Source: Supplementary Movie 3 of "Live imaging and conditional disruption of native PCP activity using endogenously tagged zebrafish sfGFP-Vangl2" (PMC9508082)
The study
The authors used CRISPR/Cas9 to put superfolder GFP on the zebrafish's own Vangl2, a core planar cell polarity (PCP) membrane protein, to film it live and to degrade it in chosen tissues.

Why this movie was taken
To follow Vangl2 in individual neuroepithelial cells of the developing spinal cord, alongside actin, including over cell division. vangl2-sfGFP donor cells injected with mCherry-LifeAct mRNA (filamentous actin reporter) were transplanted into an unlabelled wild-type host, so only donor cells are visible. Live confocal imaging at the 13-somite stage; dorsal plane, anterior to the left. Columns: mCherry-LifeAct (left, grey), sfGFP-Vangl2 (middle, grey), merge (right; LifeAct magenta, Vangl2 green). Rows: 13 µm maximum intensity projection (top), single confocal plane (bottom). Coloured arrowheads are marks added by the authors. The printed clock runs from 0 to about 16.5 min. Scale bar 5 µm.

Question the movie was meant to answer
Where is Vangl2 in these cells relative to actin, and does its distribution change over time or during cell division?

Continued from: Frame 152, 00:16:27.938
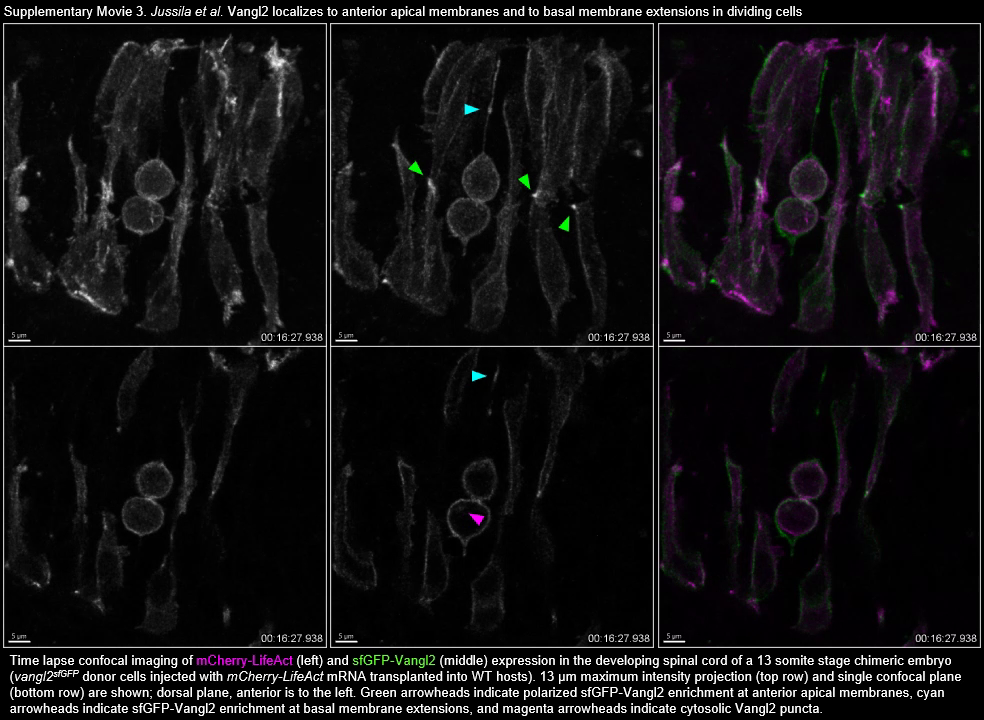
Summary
Neuroepithelial cells of the neural rod use Vangl2, with other PCP proteins, to distinguish anterior from posterior while staying apicobasally organised. Non-dividing donor cells keep Vangl2 at three marked anterior apical sites from 0:00 to 16:28, while LifeAct at midline contacts and basal feet is rebuilt in almost every new stack. Two sites dim roughly in step with the whole Vangl2 channel, which loses about a third of its signal and is probably bleaching; the middle one weakens until about 9:58 and then recovers. Junctional PCP partners probably hold Vangl2 there.

One midline cell smooths its angular outline by 4:26, starts rounding at about 5:32, is nearly round by 8:51 and circular by 11:04, keeping a thin Vangl2-rich basal process that loses its LifeAct between 7:45 and 9:58, and a fine thread at the opposite pole. Faint internal Vangl2 puncta are marked from 9:58 and brighten at 13:17. Its Vangl2 outline elongates by 13:17, furrows by 14:23 and encloses two nearly separate daughters by 15:30. One daughter inherits the process; the other forms a Vangl2-rich tip at its far pole by 16:28. Intervals showing identical images are held stacks, so real sampling is once every 66 s.

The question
The movie answers this partly. In non-dividing cells it is fairly clear: Vangl2 is enriched at anterior apical membranes, overlaps only partly with F-actin, and persists at the same sites as actin changes (0:00, 4:26, 9:58, 16:28). In the dividing cell, Vangl2 surrounds the body without obvious anterior bias, lines the basal process and appears in internal puncta (9:58, 13:17), then surrounds both daughters (16:28). Whether division removed an earlier polarity is unclear here, because this cell's anterior apical enrichment was not evident beforehand. In the paper's Supplementary Movie 4, a cell with a clear anterior Vangl2 spot loses about two thirds of its brightness in the first four minutes, before it rounds, while the rest of its membrane stays constant, so loss before division is likely. Selective enrichment, endocytosis and restored polarity are not shown: there is no membrane or endosome marker, only one division is followed in this movie, and filming ends too early.

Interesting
First, the basal process persists through mitosis after losing most LifeAct signal (7:45–9:58), and it bends or waves from 11:04. It may be an actin-poor, sometimes slack tether. I am fairly sure of the low LifeAct and unsure about tension; a rounding cell in Movie 4 also keeps a wavy, Vangl2-positive basal process. A membrane marker, a microtubule marker and laser cutting would test this.

Second, the daughters differ: the one without that process carries the visible internal Vangl2 patch (14:23–16:28) and widens a Vangl2-rich tip opposite its sister (16:28). It could be building a basal extension toward its own side, as the crossing daughter does in midline-crossing divisions [PMC2791883], or a thread may be retracting. Confidence in the tip is low, from one stack, and the patch could reflect the plane cut. Longer, faster imaging, with Vangl2 degraded in donor cells, would show whether a process grows and needs Vangl2.

Third, a posterior neighbour's basal actin collapses (7:45), blooms (9:58), collapses (11:04) and splays again (16:28), without a matching change in apical Vangl2. Repeated probing of the basal matrix is possible; I am confident of the fluctuation, not of any rhythm. Imaging every few seconds with a laminin marker and Arp2/3 inhibition would help.

